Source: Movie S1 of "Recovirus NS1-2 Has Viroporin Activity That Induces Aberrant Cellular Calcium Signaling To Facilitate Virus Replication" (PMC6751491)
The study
The authors work with Tulane virus, a rhesus enteric calicivirus that grows in ordinary cell culture, and use long-term live imaging to examine calcium in host cells during infection.

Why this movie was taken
It compares infectious doses. LLC-MK2 monkey kidney cells stably express GCaMP6s (green, brighter when cytosolic calcium rises). Four panels, by their labels: mock (top left), virus at a multiplicity of infection (MOI) of 1 (top right), 5 (bottom left) and 10 (bottom right). The published caption mentions irradiated (inactivated) virus as the comparison, but no panel carries that label; the control panel is labelled mock. Widefield epifluorescence, 20x objective. Inoculum was removed after 1 h and imaging generally began about 2 h after infection, at 1 or 2 images per minute; the movie seems to show fewer. The printed clock runs from 00.00 to 17.51 hours; whether zero is infection or the start of imaging is not stated. Scale bar 100 µm.

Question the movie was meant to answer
Does cytosolic calcium behave differently in virus-inoculated and control cells over time, and does the dose matter?

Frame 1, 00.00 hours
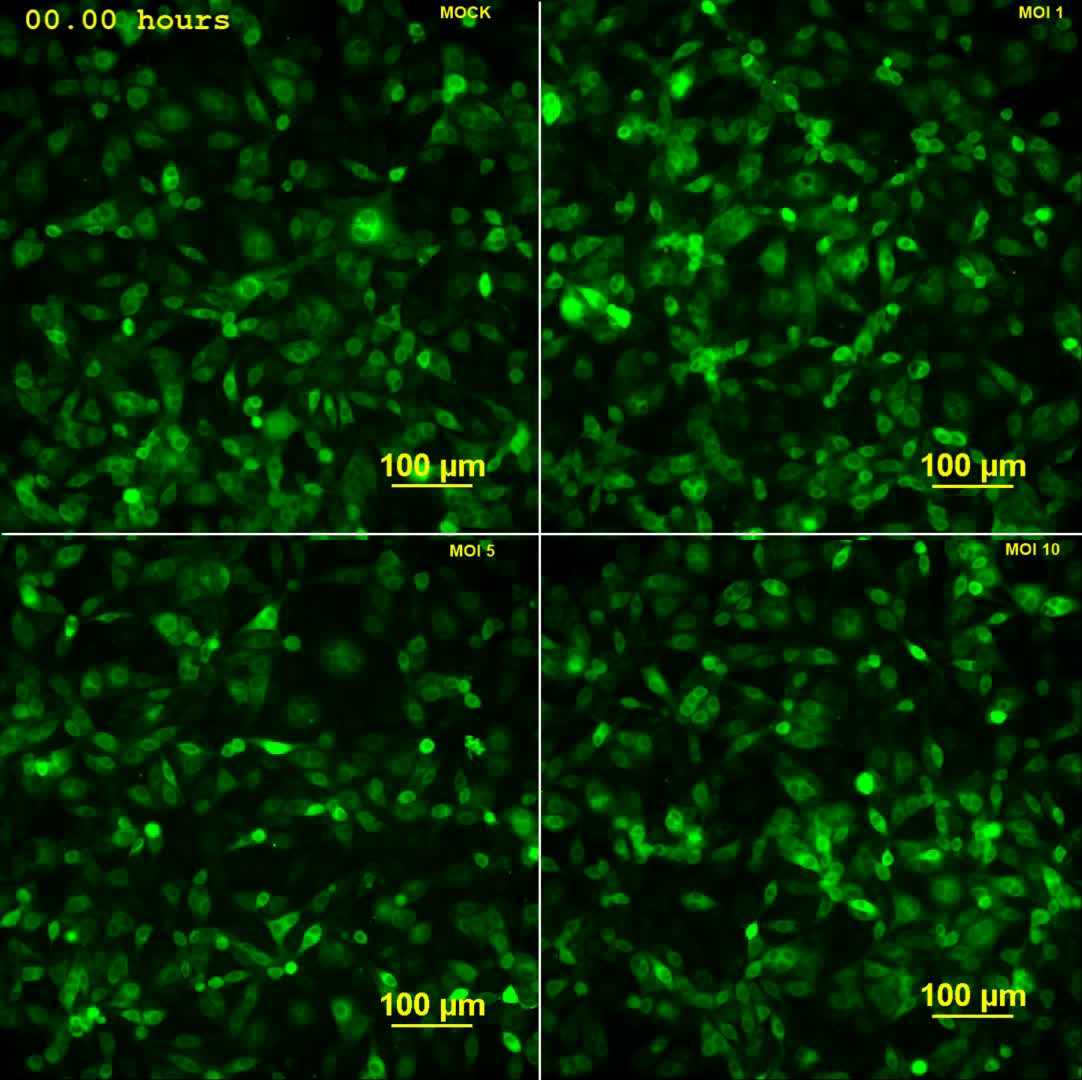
LLC-MK2 kidney epithelial cells hold resting cytosolic calcium near 100 nM: pumps move it out across the plasma membrane and into the ER, so opening store or surface channels can raise it quickly. GCaMP6s reports this because calcium-bound calmodulin clasps its partner peptide and brightens the fluorescent protein. Tulane virus, a positive-strand RNA virus, must enter, translate its polyprotein and replicate on remodelled host membranes, and the experiment asks whether that programme disturbs calcium. If particles distribute randomly, MOI 1 should reach about 63% of cells and MOI 5 or 10 nearly all, so dose may alter both how many cells respond and how soon.

At this point the populations look alike and largely at rest. Spread, spindle-shaped or polygonal cells glow modestly, many with a darker nucleus because the sensor is mostly cytoplasmic. A few intensely bright, often rounded cells occur in every condition, including mock, so they cannot be credited to virus; they may be dividing, dying, thicker or expressing more sensor. MOI 1 already has the most conspicuous bright clusters, which does not follow dose and probably reflects local crowding or expression. One frame cannot separate sensor amount from calcium, so each cell's later change matters most.

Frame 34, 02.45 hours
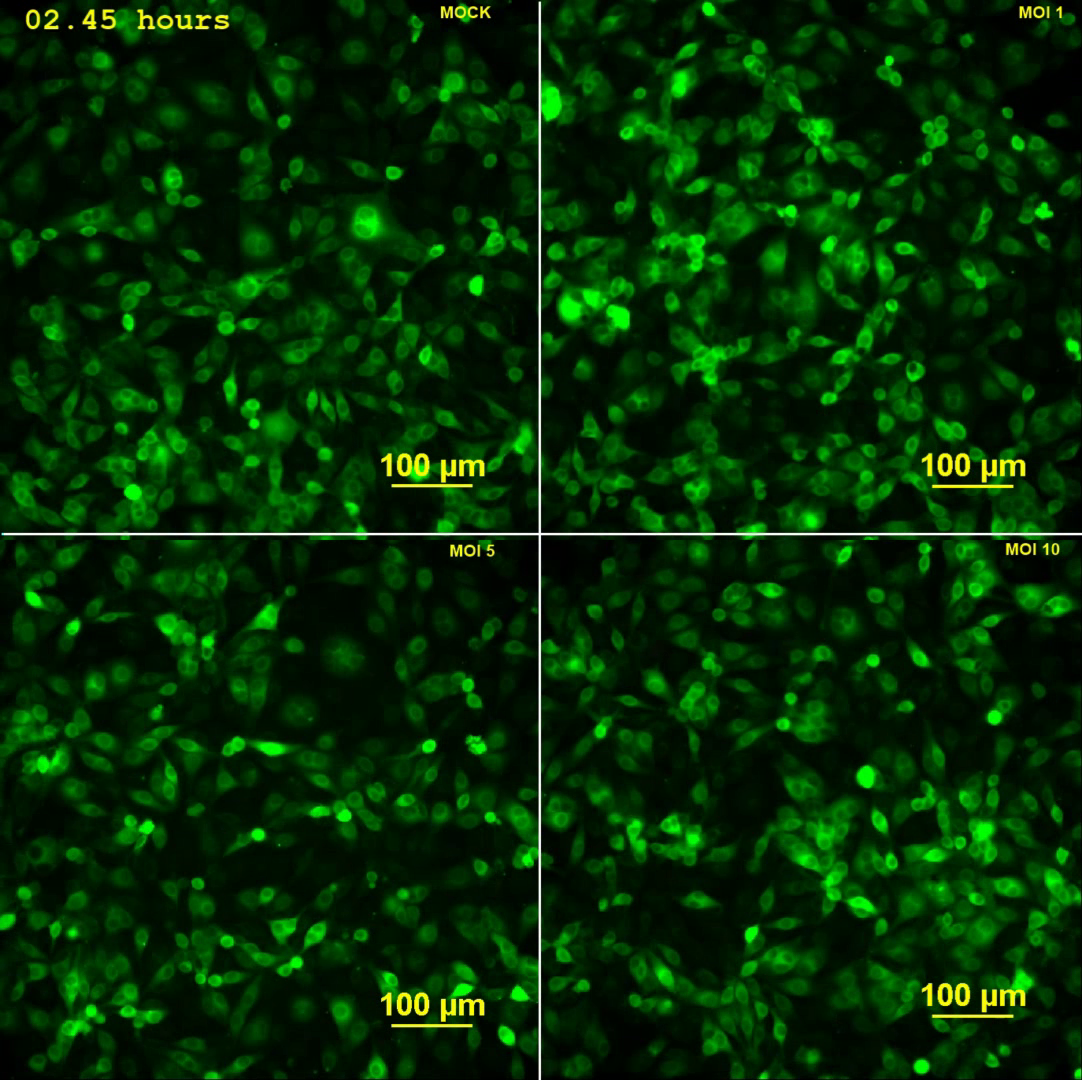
The cells are still holding calcium near baseline, and inoculation has produced no clear, dose-ordered response. Over these 2.45 hours most cells in all four populations keep their modest GCaMP6s signal and dark nuclei while they shift, spread and rearrange slightly. Every population, mock included, brightens by about a tenth, mostly within the first hour, and then holds. A rise shared with mock cannot come from virus; recovery from handling, warming or a settling focus probably explains it.

The most intense cells, including the large one in mock, the clusters at MOI 1 and the rounded cell at MOI 10, stay bright throughout. That argues against brief calcium spikes or ordinary mitosis, and favours high sensor expression, cell thickness or chronically poor calcium control.

A quiet start fits a virus that must first accumulate proteins, which in other caliciviruses takes hours. Any entered genomes are probably being translated and beginning replication now, though the sensor cannot show this. Calcium spikes lasting seconds could also fall between images, which are 21 minutes apart.

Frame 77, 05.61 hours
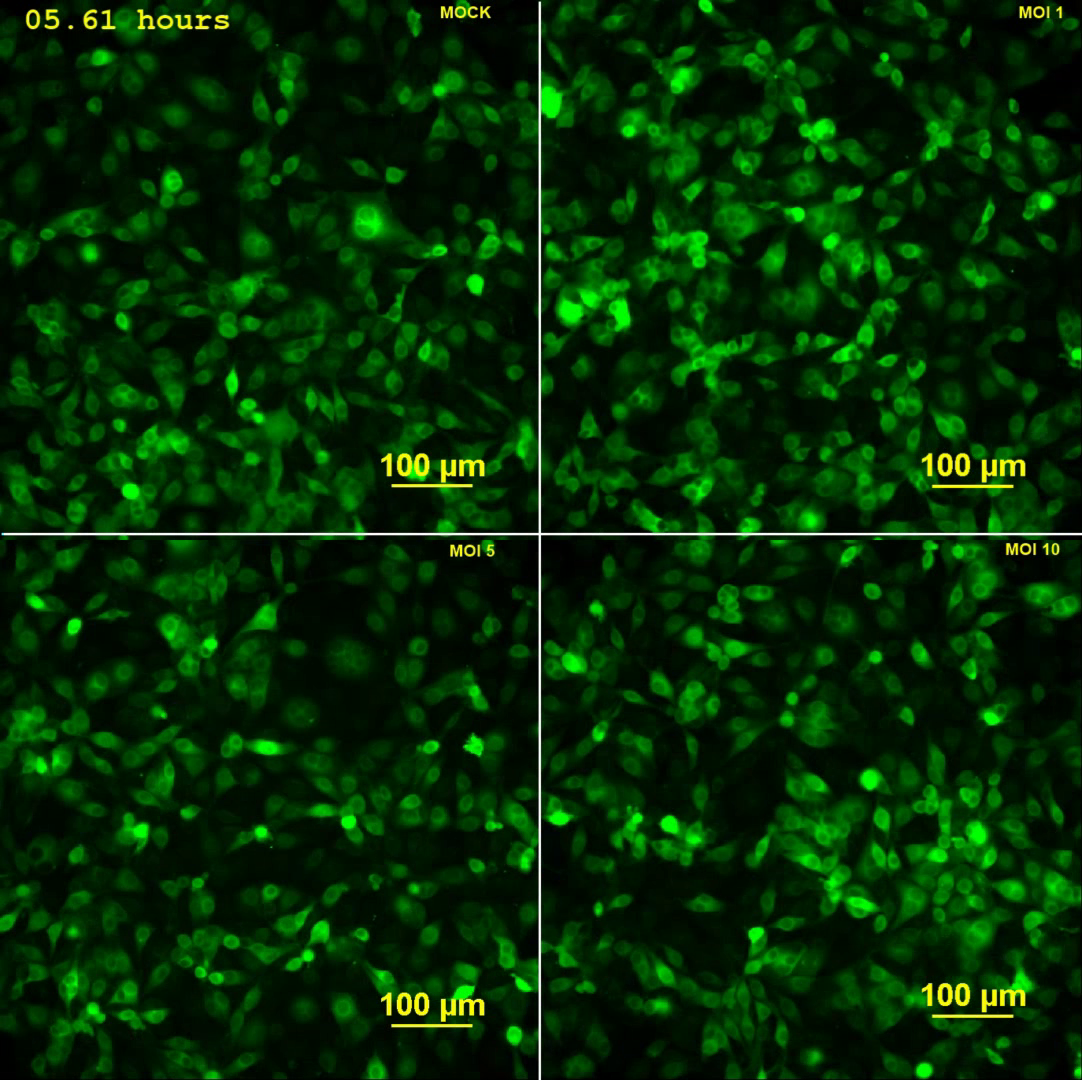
Most cells in all four populations still hold calcium near baseline, but a few at MOI 10 may be starting to lose that control. In a small group at the left of that population, already moderately bright with visible dark nuclei, three cells turn intensely bright between 4.55 and 4.90 hours. One contracts to a smooth, compact shape and stays bright at 5.61; another shrinks beside small fragments or blebs by 5.25. A cell above them brightens by 5.25. Signal lasting over half an hour suggests sustained calcium elevation rather than a single brief spike, although contraction also concentrates the sensor in a thicker cell.

These could be the earliest productively infected cells. Tulane virus NS1-2 is an ER-localised viroporin that disturbs cytosolic calcium [PMC12172428], so leak from the ER is plausible. The case is weak, though: in MA104 cells the protein was first detectable in bulk at 10 hours [PMC12172428], so these cells would be early. Mock also gains a bright rounded cell, MOI 1 gains a few, and MOI 5 shows no comparable rise. Division or background death could explain such isolated cells, so no population-wide or dose-ordered response is established yet.

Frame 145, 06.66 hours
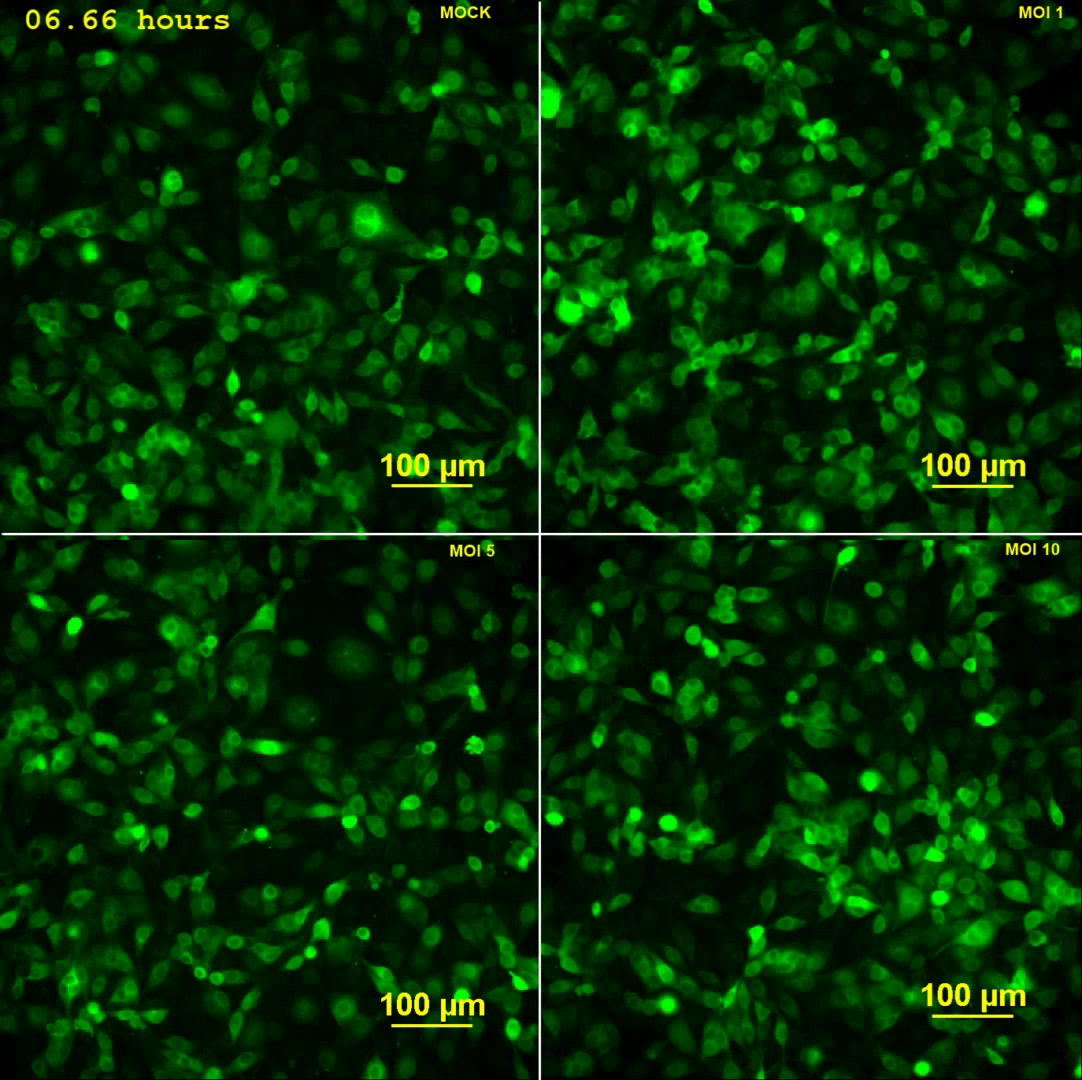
At MOI 10, more individual cells are now losing their low calcium baseline, one at a time rather than as a wave. A cell with a long trailing process brightens by 6.31 hours and stays bright at 6.66. Two neighbouring cells in the upper left brighten one after the other, a compact cell at the edge of the crowded patch joins by 6.66, and a round cell near the lower edge climbs steadily from 5.3 hours to become intense at 6.31. Such scatter would fit infections reaching a protein threshold at different times. It also fits this cell line: rotavirus, which sends calcium waves through other monkey kidney cells, raised none in LLC-MK2 cells, which did not respond to the wave signal ADP [PMC10790754].

Calcium can also fall again: the cell above the early bright group has dimmed, so elevation is not sustained in all of them, although its change in shape may contribute. Mock gains little and one of its bright rounded cells fades. MOI 1 is mostly unchanged, but at MOI 5 a rounded cell right of centre and an irregular cell at the left are just beginning to brighten at 6.66. Most cells everywhere remain near baseline, so dose dependence is only suggested.

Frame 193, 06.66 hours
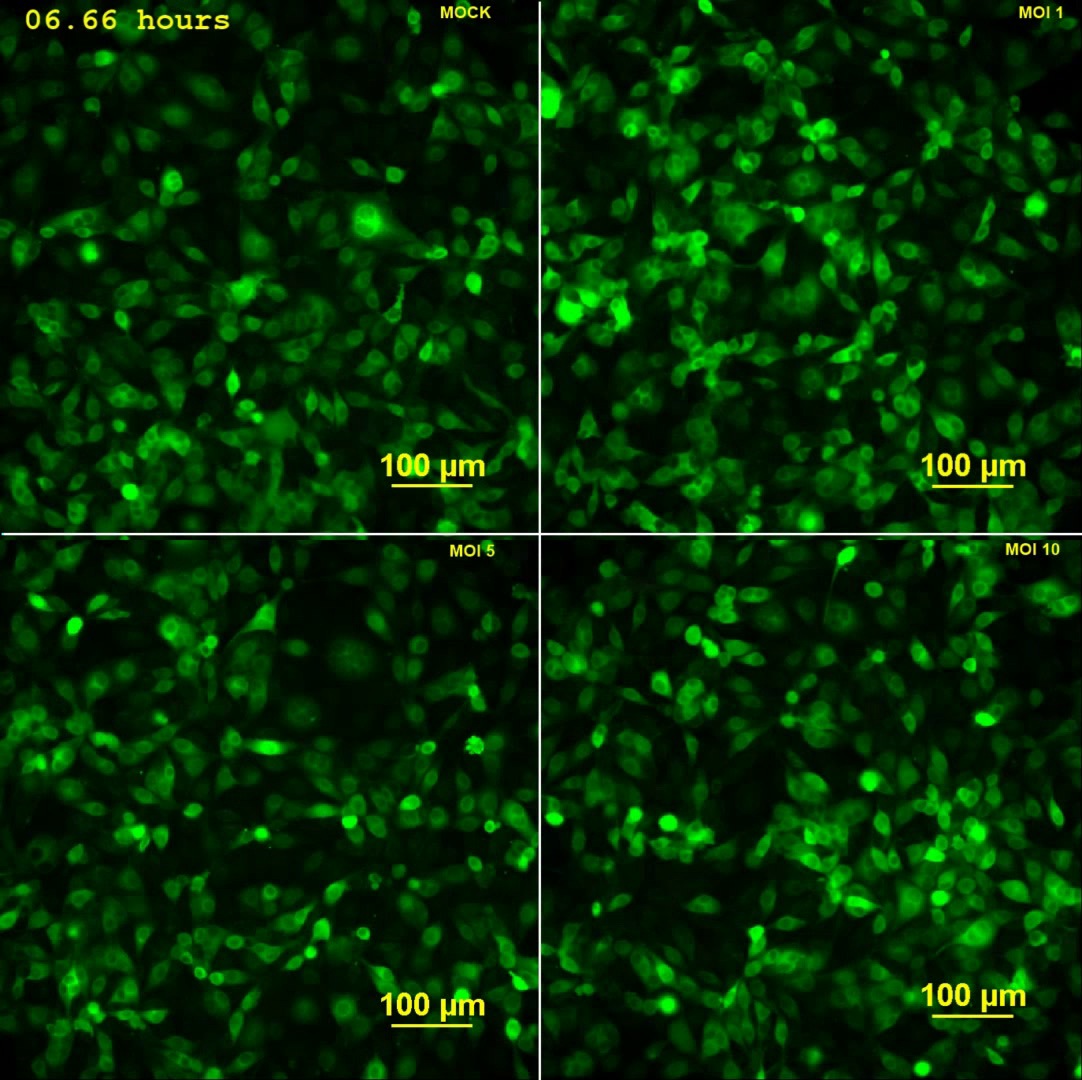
No biological time passes here: the clock stays at 06.66 hours and every cell in all four populations keeps the same shape, position and GCaMP6s signal, so the movie is holding on a single moment. Living LLC-MK2 cells would shift and their calcium would fluctuate, so this stillness says nothing about whether calcium is stable, and the bright MOI 10 cells cannot be credited with a longer elevation because of it.

The state of the system is therefore as before: scattered cells at MOI 10 have raised signal, most of their neighbours remain near baseline, and mock, MOI 1 and MOI 5 show no comparable new response. Whether those MOI 10 cells are the leading edge of a spreading infection response, or just isolated cells in trouble, depends on what happens once the clock advances.

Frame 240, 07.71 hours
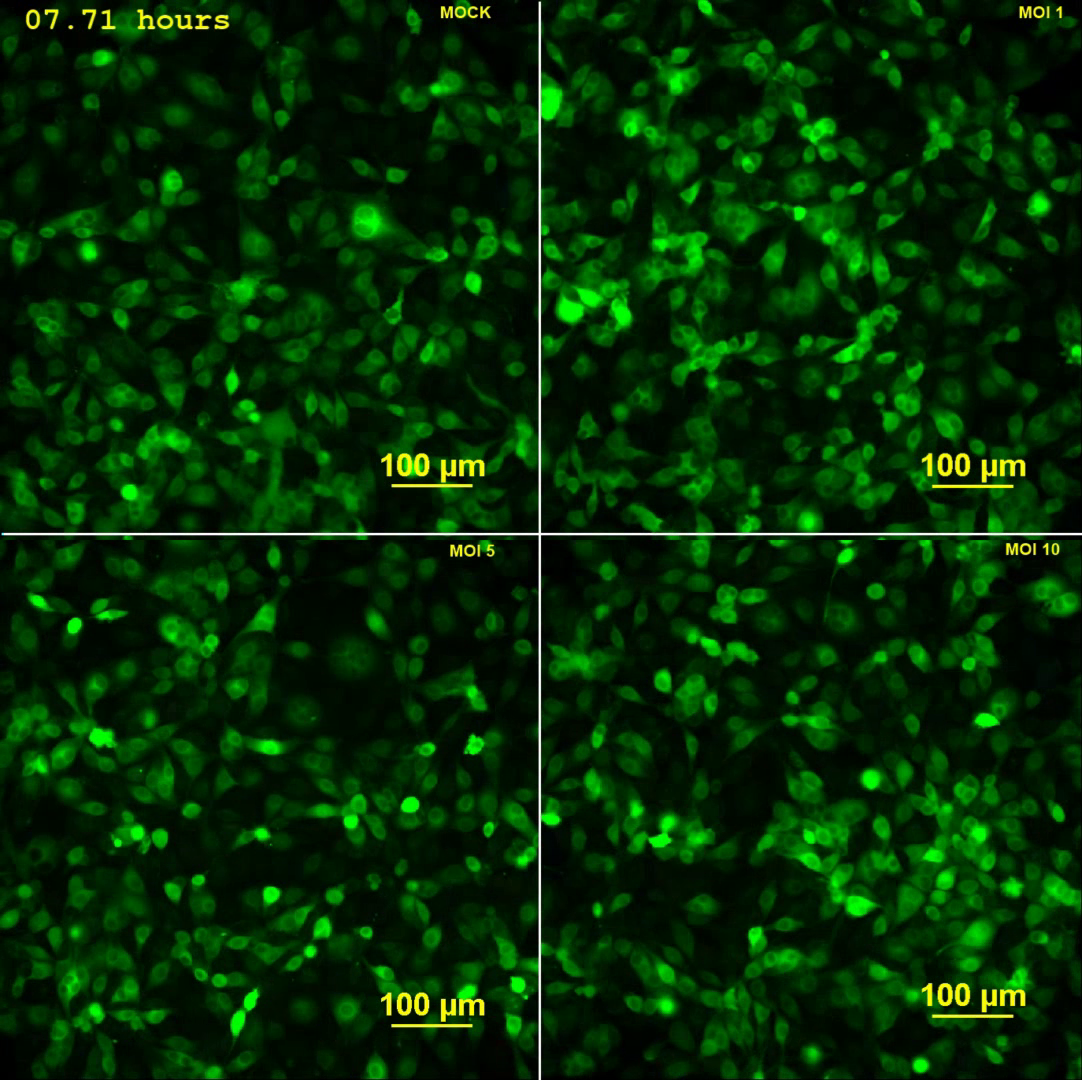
MOI 5 now joins MOI 10 in letting individual cells slip from their calcium baseline. At MOI 5, an adjacent pair of elongated cells low in the population is bright by 7.01 hours, and a rounded cell right of centre becomes one of the brightest in that population at the same time and stays so. By 7.71, an irregular cell at the left and a compact cell above the pair have brightened too. Mock stays nearly unchanged; MOI 1 gains only modest signal beside its existing bright cluster. This begins to favour an effect of higher dose, although the pair could be recent daughters and a few cells do not establish grading.

At MOI 10 the response turns over rather than simply growing. One of the upper-left pair and the compact cell at the crowded patch lose much of their signal within about an hour, while the cell with the trailing process stays bright as its body contracts. A neighbour of the pair and an angular cell in the early group brighten. Calcium probably leaks or enters in episodes in some cells, with ER and plasma-membrane pumps clearing it between them. Sensor loss from dying cells, or cells moving out of focus, could also dim the signal.

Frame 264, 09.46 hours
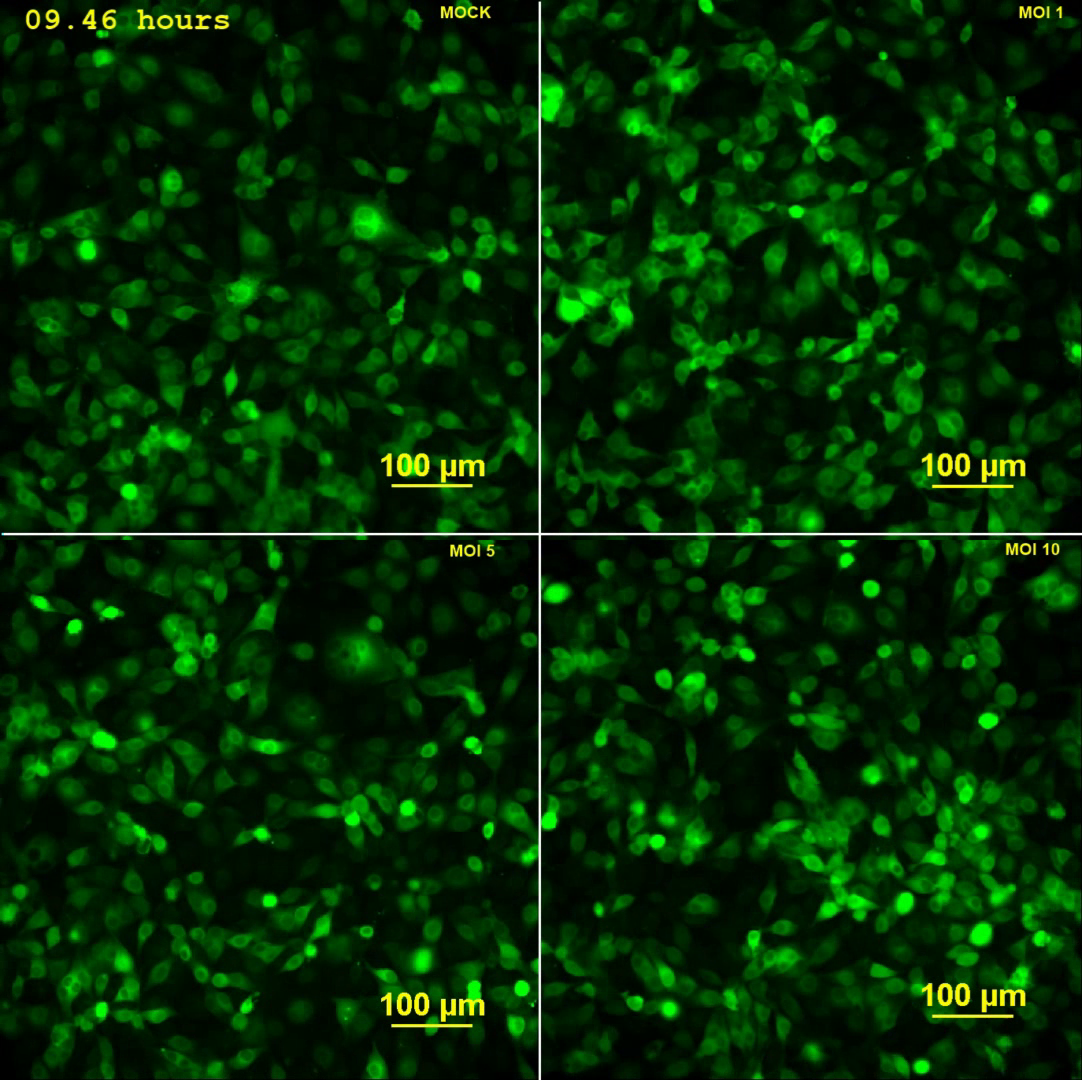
At MOI 10, some cells pass through a calcium rise and return, while others contract as they brighten. An elongated cell near the centre climbs from 7.71 hours, peaks around 8.41 and has lost most of the rise by 9.46, while staying spread, so release or entry followed by clearance is likely. The rounded cell above the crowded patch also flickers, dim at 8.06, bright at 8.41 and 8.76, dim at 9.11. It has been among the brightest since the start, however, so its swings need not reflect virus. Neighbouring bright cells and the field's sharpness hold steady, but a loosely attached cell could bob in and out of focus.

Within the patch, two broader cells become compact and intensely bright between 8.41 and 8.76 and stay so. Calcium-driven actomyosin contraction or early cytopathic damage could cause this, but rounding also thickens the sensor layer. New bright cells appear near the upper edge by 9.46.

At MOI 5, a large spread cell brightens from 8.76 while staying flat, which favours a real calcium rise, and the earlier elongated pair dims. Between 6.66 and 9.46 hours about 20 abrupt local brightenings occur at MOI 10 and 13 at MOI 5, against one in mock and none at MOI 1. The high-dose pattern is stronger, though most cells everywhere remain near baseline.

